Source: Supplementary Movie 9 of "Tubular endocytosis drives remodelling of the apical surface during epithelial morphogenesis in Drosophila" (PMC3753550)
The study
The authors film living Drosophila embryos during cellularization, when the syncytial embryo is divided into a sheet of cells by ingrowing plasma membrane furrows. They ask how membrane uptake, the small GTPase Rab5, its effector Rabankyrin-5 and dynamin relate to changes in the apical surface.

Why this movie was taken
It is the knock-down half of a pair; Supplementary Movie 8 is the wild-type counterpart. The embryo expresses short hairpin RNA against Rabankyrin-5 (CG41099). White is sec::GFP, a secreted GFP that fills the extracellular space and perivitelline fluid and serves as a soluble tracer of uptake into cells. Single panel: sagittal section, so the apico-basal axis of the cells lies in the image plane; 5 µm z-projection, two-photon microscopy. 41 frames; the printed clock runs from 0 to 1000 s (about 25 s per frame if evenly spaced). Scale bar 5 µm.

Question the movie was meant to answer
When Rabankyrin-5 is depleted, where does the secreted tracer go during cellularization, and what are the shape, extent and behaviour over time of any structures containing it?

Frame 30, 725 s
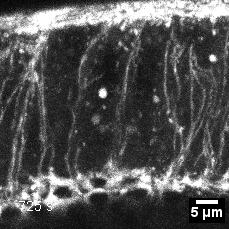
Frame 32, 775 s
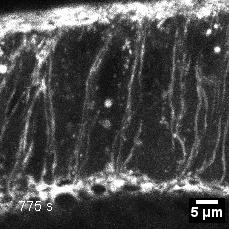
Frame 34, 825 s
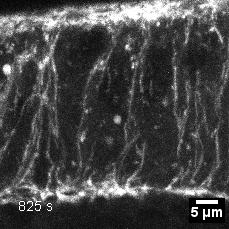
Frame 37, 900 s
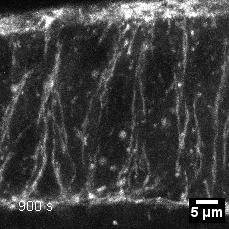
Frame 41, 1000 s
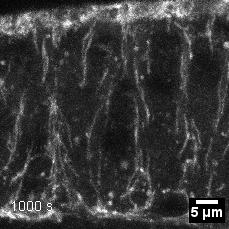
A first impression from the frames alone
Strands that look like lateral boundaries end in bulbs deep in the cell. At 900-950 s at least two long tracer-filled lines stop several µm above the basal band, each with a small bright swelling at its end. At 925 s small separate puncta lie near the deep end of one of them. Traced upward, these lines run most of the cell height, possibly over 25 µm. If they are endocytic tubules rather than furrows, the notes greatly underestimate tubule length and have classed some as boundaries. Bulb-tipped ends match the apical tubules seen earlier. Oblique furrows leaving the section, with an overlapping endosome, are the main alternative.

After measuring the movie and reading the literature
Bulb-ended strands are probably tilting cell boundaries
In one fly embryo lacking Rabankyrin-5, a long tracer-filled line stops deep in the tissue at a bright blob for two frames, but it is probably a boundary between cells that earlier ran to the base and later tilts out of the imaged slice, with a spot briefly on it.

The embryo is bathed in a secreted fluorescent tracer that fills the gaps between cells, so a cell boundary and a tube opening to the outside both look like bright lines. The first reader saw late lines ending in bulbs and asked whether some 'boundaries' are enormous endocytic tubules.

The tests that would decide this, separate z-slices and a membrane or Rab5 marker, are not available. What follows is one embryo, with one strand traced quantitatively.

The picture is partly there. One of the two strands has a clear terminal bulb, in two frames (38-39): a line 28, then 24 µm long stops about 10 µm above the basal band, at a spot about four times the cytoplasm's noise level. The right-hand strand is weaker: a tip spot in frame 37 is a free spot by frame 38.

History argues against a tubule. In eight of eight sampled frames from 24 to 33 the hand-guided trace of the middle line comes within 0-3 µm of the basal network; the gap then opens to about 10 µm by frame 38. From frame 39 the line's top also lies about 10 µm below the surface. Loss of both ends suits a tilting sheet leaving a 5 µm slab, not a tube fed from the surface. By eye the right-hand line also reaches the base in frames 35-36.

Some results do not help. An automatic path test could not show that the middle line's link to the base is stronger than chance paths in this crowded field; only its weakest-stretch score separated early (8/8 above the median) from late frames (0/5). In frame 20 the lowest part of the trace had no signal.

Wild type is the useful control: late lines there also stop in mid-cell, at about the same rate per length of line, 0.07 per µm in each movie. Line ends carry spots no more often than random points on lines, 13/128 against 20%, while injected spots are found at 62/68 ends. That test excludes short apical tubules and cannot rule out rare bulbs.

Genuine bulb-tipped tubules exist earlier in this movie. The paper reports them, follows one past the nuclear base by electron microscopy and describes vacuoles budding from tips here. Its S4 panels, labelled up to 550 s, omit these late strands.

I conclude that the middle strand is probably a boundary leaving the section (about 75%, inferred), with an unidentified spot briefly on it. A tubule, especially on the right, is not excluded, but would only extend the paper's own claim.

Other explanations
(a) Very long bulb-tipped apical endocytic tubule (as proposed): about 10% middle, 20% right. For: the paper's tubules have terminal varicosities; undoubted bulb-tipped apical tubules occur in this movie. Against: earlier reach to the base, later loss of the apical part, brief bulb; the undoubted ones are shorter and thicker.
(b) Tubule running alongside a boundary, which supplies most of the visible length: about 13% middle, 13% right. For: paired lines in frames 35-38, which a 5 µm projection cannot separate. Against: both lines fade together apically.
(c) Noise or display artefact: under 2%; bulb is about four times the cytoplasm 95th percentile.
(d) Bleaching or depth attenuation alone: contributes, but other lines still reach the base in the same frames.

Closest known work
Nearest: PMC3753550, opened: same movie; reports bulb-tipped tubules past the nuclear base, budding vacuoles. These late strands are not discussed; what is left is only a caution that some late bulb-ended lines are probably boundaries.
PMC514490, opened in passages: mammalian Rabankyrin-5 controls (macro)pinocytosis; no such strands in them.
PMC6063940, opened in passages: fixed 6-8 h Drosophila embryos, 15% of cells outside folds change neighbours between apical and basal sides. Same geometric idea; different stage and no tracer.
PMC4359736, not opened: dynamin on syncytial furrows.

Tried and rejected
Free-path continuity test: mean signal does not separate the strand from control starts in any period except a low value late (0.04-0.27 in frames 37-41); only its weakest-stretch score separates early from late, and that split was noticed after running it. End-versus-spot test: no enrichment; the first version missed the frame-38 bulb, because the line was traced 10 px beyond it, hence wider windows and injected spots. In frames 12-26, where real bulb-tipped tubules exist, it also shows no enrichment (78/166 = 0.47 vs 0.74), because short lines and apical ends are excluded; so its positive control is the injection, plus five hand-marked tubule bulbs with response 72-99, and it cannot rule out rare bulbs. The side corridor in a check crosses a neighbouring strand late, so its comparison is not used except where stated. Drift by phase correlation was too irregular to say whether the bulb moves along the line.

